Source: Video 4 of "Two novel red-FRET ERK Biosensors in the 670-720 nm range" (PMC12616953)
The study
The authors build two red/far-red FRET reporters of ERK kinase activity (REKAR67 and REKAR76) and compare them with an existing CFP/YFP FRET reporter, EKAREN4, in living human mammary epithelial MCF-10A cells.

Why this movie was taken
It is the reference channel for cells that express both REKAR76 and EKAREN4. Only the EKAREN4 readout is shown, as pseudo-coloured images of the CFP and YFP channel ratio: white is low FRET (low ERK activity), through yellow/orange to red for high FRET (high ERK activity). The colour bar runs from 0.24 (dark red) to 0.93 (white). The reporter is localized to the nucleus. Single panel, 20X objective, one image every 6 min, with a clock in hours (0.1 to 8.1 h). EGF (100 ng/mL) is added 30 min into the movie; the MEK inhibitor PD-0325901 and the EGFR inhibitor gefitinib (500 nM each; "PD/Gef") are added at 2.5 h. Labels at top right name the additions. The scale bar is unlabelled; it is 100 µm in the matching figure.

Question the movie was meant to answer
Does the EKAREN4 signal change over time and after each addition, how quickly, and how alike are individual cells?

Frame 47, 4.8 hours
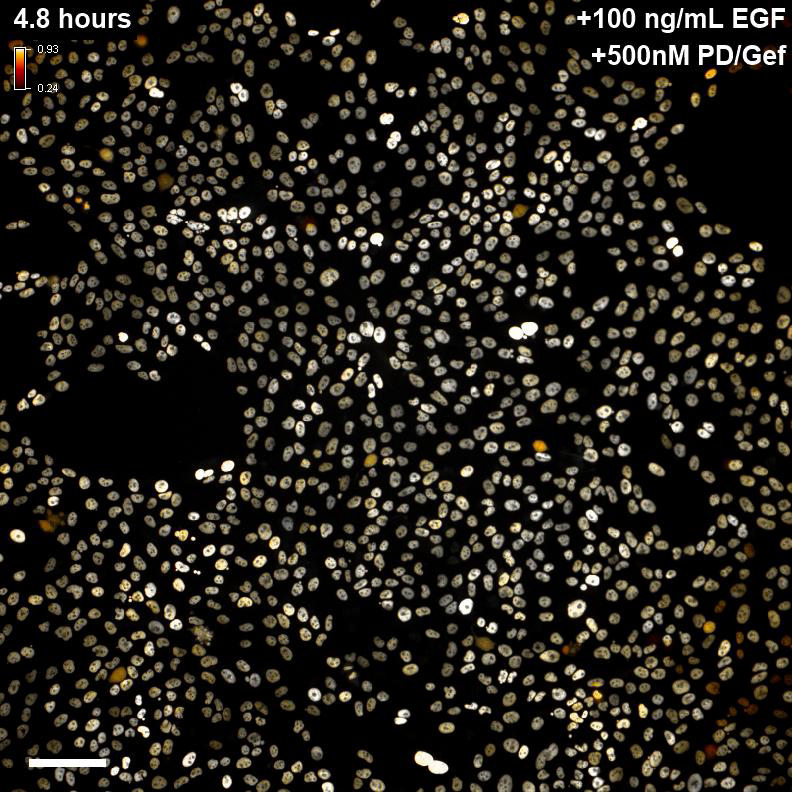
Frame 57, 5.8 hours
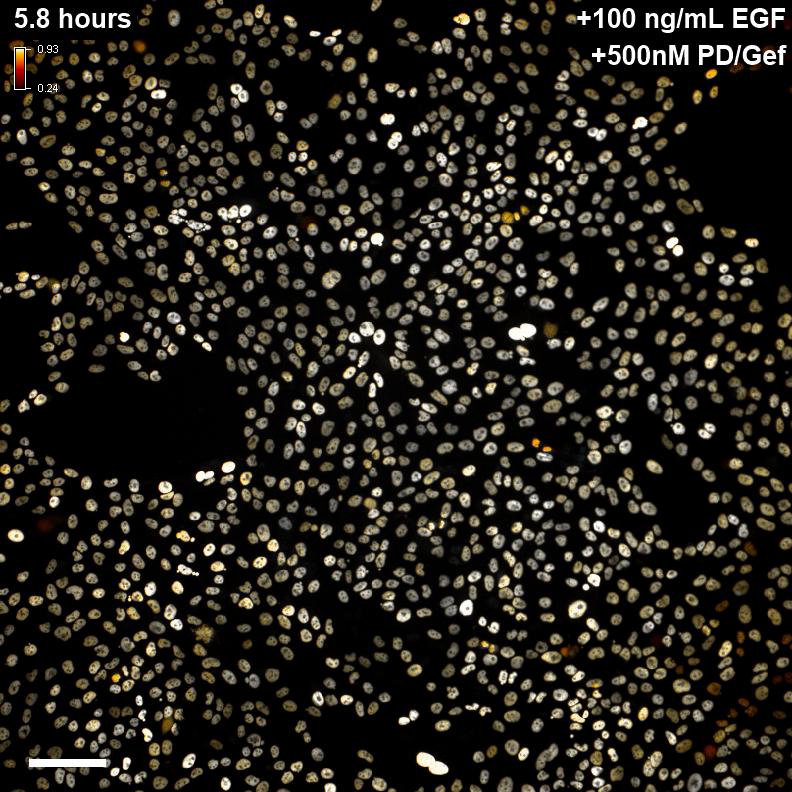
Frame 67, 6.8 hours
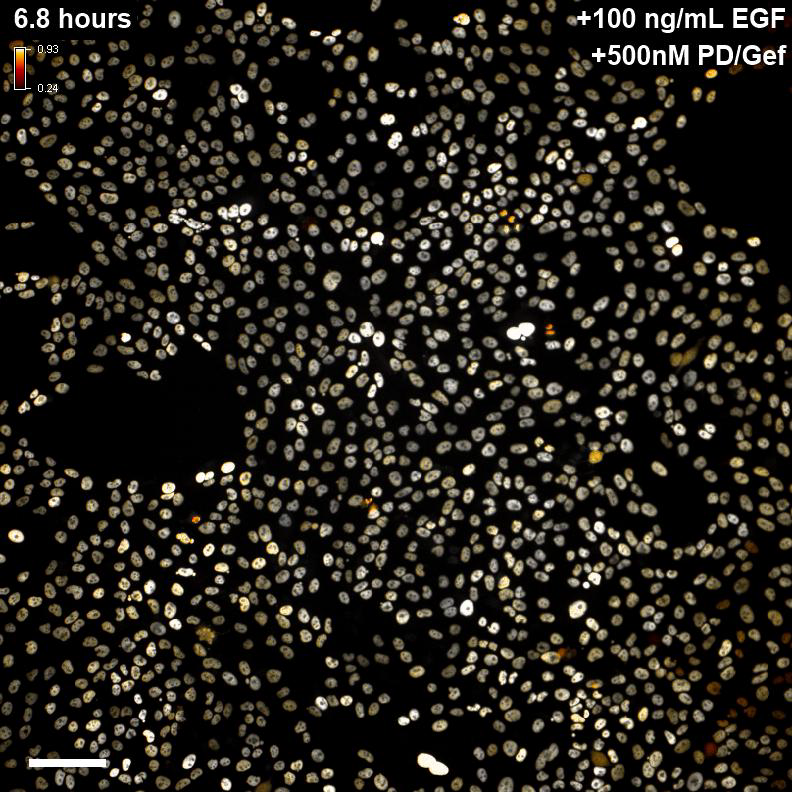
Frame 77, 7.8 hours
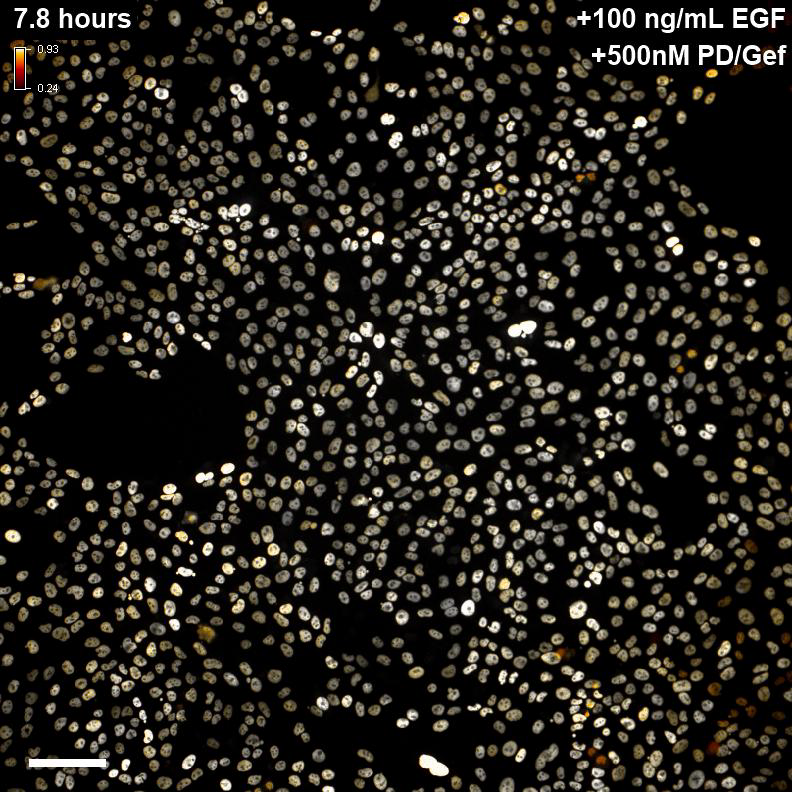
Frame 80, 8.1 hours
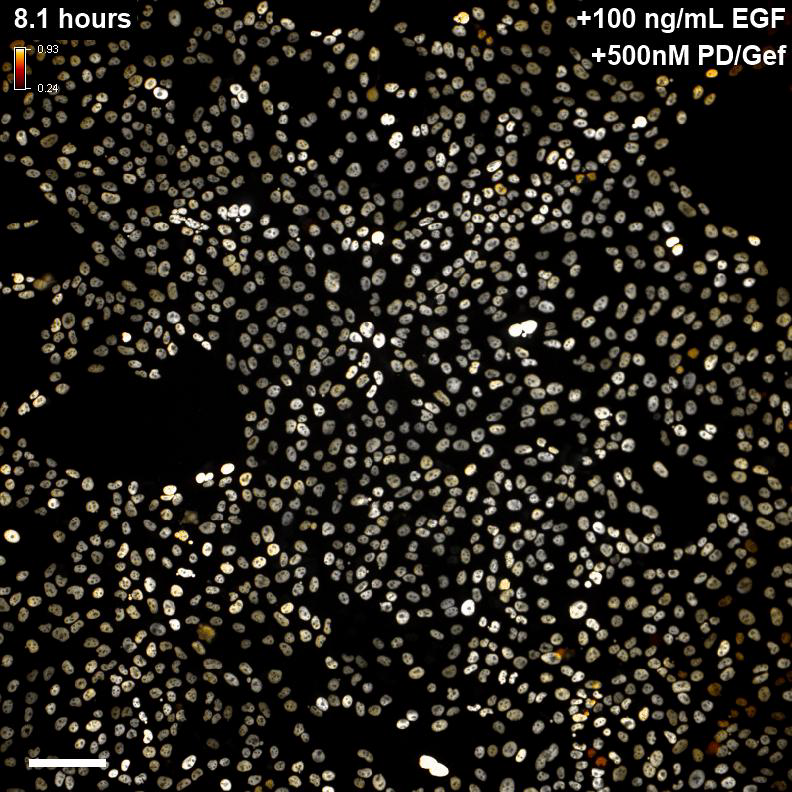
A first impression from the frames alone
Daughter nuclei give a second FRET rise, higher than their mother's mitotic level, while MEK is blocked. Seen: the mother is only intermediate when rounded (frames 57-61) and the signal is low and faint at separation (frame 64). The two daughters are then strongly high at frames 66-70, fade at frame 73 and are near baseline at frame 75. A pair at the upper right of the crowded interior peaks the same way at about frame 70. Established: CDK1 activity falls at anaphase, so CDK1 alone should not produce a larger peak after separation. Inference: an early-G1 kinase, low phosphatase access in newly formed nuclei, import of a phosphorylated or folded pool, or donor/acceptor imbalance in small dim nuclei could act. My notes say the companion REKAR76 movie shows little second rise, which would point to something specific to EKAREN4.

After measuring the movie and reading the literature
Newborn nuclei briefly re-light an ERK sensor
With the ERK pathway blocked, an ERK sensor rises as a cell divides, resets when the chromosomes separate, and in 18 of 48 followed divisions rises again for roughly half an hour in one or both daughter nuclei, going above the mother's level in 10 of 48; the cause is untested.

The deciding tests cannot be run on these files: there are no raw CFP and YFP channels, no phospho-dead EKAREN4, and no inhibitors added after anaphase. What follows is a display-level observation with an untested cause.

MCF-10A cells under MEK and EGFR inhibition show a sequence in the EKAREN4 channel. The rounded mother turns orange (higher FRET), the colour resets when the chromosomes separate, sharp small white nuclei appear, and in some divisions the daughters turn orange or red and then fade. In the named cell the decoded ratio is 0.86 in the mother, 0.91-0.92 at separation, 0.77-0.78 in the daughters and 0.92 at the end.

In 48 divisions from four EKAREN4 movies, chosen nearly always by the rounded mother, the reset occurs in 48, a second rise in 18, and a rise above the mother in 10. The first reader's title therefore describes a minority. The same tracker on control nuclei gives such a dip in 22 of 2697 tracks, and in 14 of 1964 small ones, so the 18 are not chance or small size alone. Sister minima correlate within every movie, although in 5 pairs only one sister passes the threshold. Brightness, area and time do not predict the dip. Five newborn pairs show the change before EGF and inhibitors, so the drugs do not cause it; these cells do not test MEK independence.

Continuous CDK1 phosphorylation is unlikely because of the reset. An optical effect of compact nuclei remains serious: fringes are visible, and summing over a fixed disk keeps the dip in 3 of 6 cases but weakens it in 3. Re-phosphorylation by returning ERK or another kinase fits the delay and sister agreement, but is inference. REKAR76 shows little or no second rise in the same cells, yet it moves little even at the EGF plateau and has a much lower signal-to-noise ratio, so its silence does not show that the effect is specific to EKAREN4.

The source paper reports none of this in its text, Figs 1-3 or Supplementary Fig. S1. The nearest paper opened is Wilcockson 2023: ERK is erased at mitosis and returns in daughters within 5-45 min, variably, in embryos with signalling on. What remains new is a transient return with MEK and EGFR inhibited. The original EKAREN4 paper could not be found to check. Practical value: exclude or model recently divided cells when reading this reporter as ERK activity.

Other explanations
1) Optical or physical effect of small rounded nuclei (chromatic defocus, channel shift, crowding, pH): about 35%. For: colour fringes on some daughters; fragments of a post-mitotic dying cell are orange; red sensors silent; fixed-disk sums reach 0.75-0.78 in 3 of 6 but only 0.86-0.88 in the other 3. Against: equally small anaphase nuclei are white; small control nuclei dip in 14/1964; no area or brightness correlation.
2) Residual or returning ERK: about 25%, within the phosphorylation estimate. For: Wilcockson 2023 reports ERK reactivating in daughters with variable kinetics (5-45 min), the same time scale; non-dividing nuclei occasionally pulse (22/2697). Against: population stays at 0.916-0.921 after inhibitor, and there ERK falls before mitosis and later persists, while here the rise fades.
3) CDK1 continuing through exit: under 5% given the reset. CDK2, CDK4/6, JNK, p38, transcription CDKs: untested.
4) Import of a phosphorylated pool: about 5%.
5) Low signal or background: under 10%.
EKAREN4-specificity is not shown: in 15 daughter pairs with a dip and a red companion, the red ratio changed by 0.005 or less in most, but by -0.014 (582,179) and -0.022 (719,723, dim) in two, one had no baseline, and several are dim. REKAR76 moves only 0.782 to 0.764 at the EGF plateau, has SNR about 15 against 54 for EKAREN4, and six of the 15 are the T/A mutant, which cannot respond.

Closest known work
PMC7615346, Wilcockson 2023 (opened by passages) is nearest: modErk-KTR in zebrafish and Drosophila; ERK falls 2-3 min before mitosis and daughters reactivate with variable kinetics (5-45 min) and amplitude; unmodified KTR shows MEK-independent CDK1 signal. Same: low at exit, then variable return in daughters. Differs: embryos, KTR rather than FRET, post-mitotic traces with signalling on, sisters can differ. Left as new: a transient return in a CDK1-desensitised FRET reporter with MEK and EGFR inhibited, in MCF-10A, that fades within about 75 min. PMC12616953 (source, opened): does not report it. PMC12706509 (searched inside): no mitosis passage, only the reference. PMC7213986 (abstract only): CDK4/6 active or inactive after mitosis. Ponsioen 2021 (EKAREN4 source) not found, not opened; it may contain mitotic traces.

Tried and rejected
Orange-pair search replaced by a rounded-mother search to avoid selecting on the effect. No duplicated or spliced frames; large jumps at the additions, plus frame 53 in two other movies. Brightness, area and time rejected as predictors. Drug-caused effect rejected by five pre-EGF pairs. Chance dips rejected by control tracks. Between-movie differences as the sole source of the sister correlation rejected. Title claim 'higher than the mother' holds in 10/48 only. REKAR76 as a decisive negative control rejected as too insensitive.

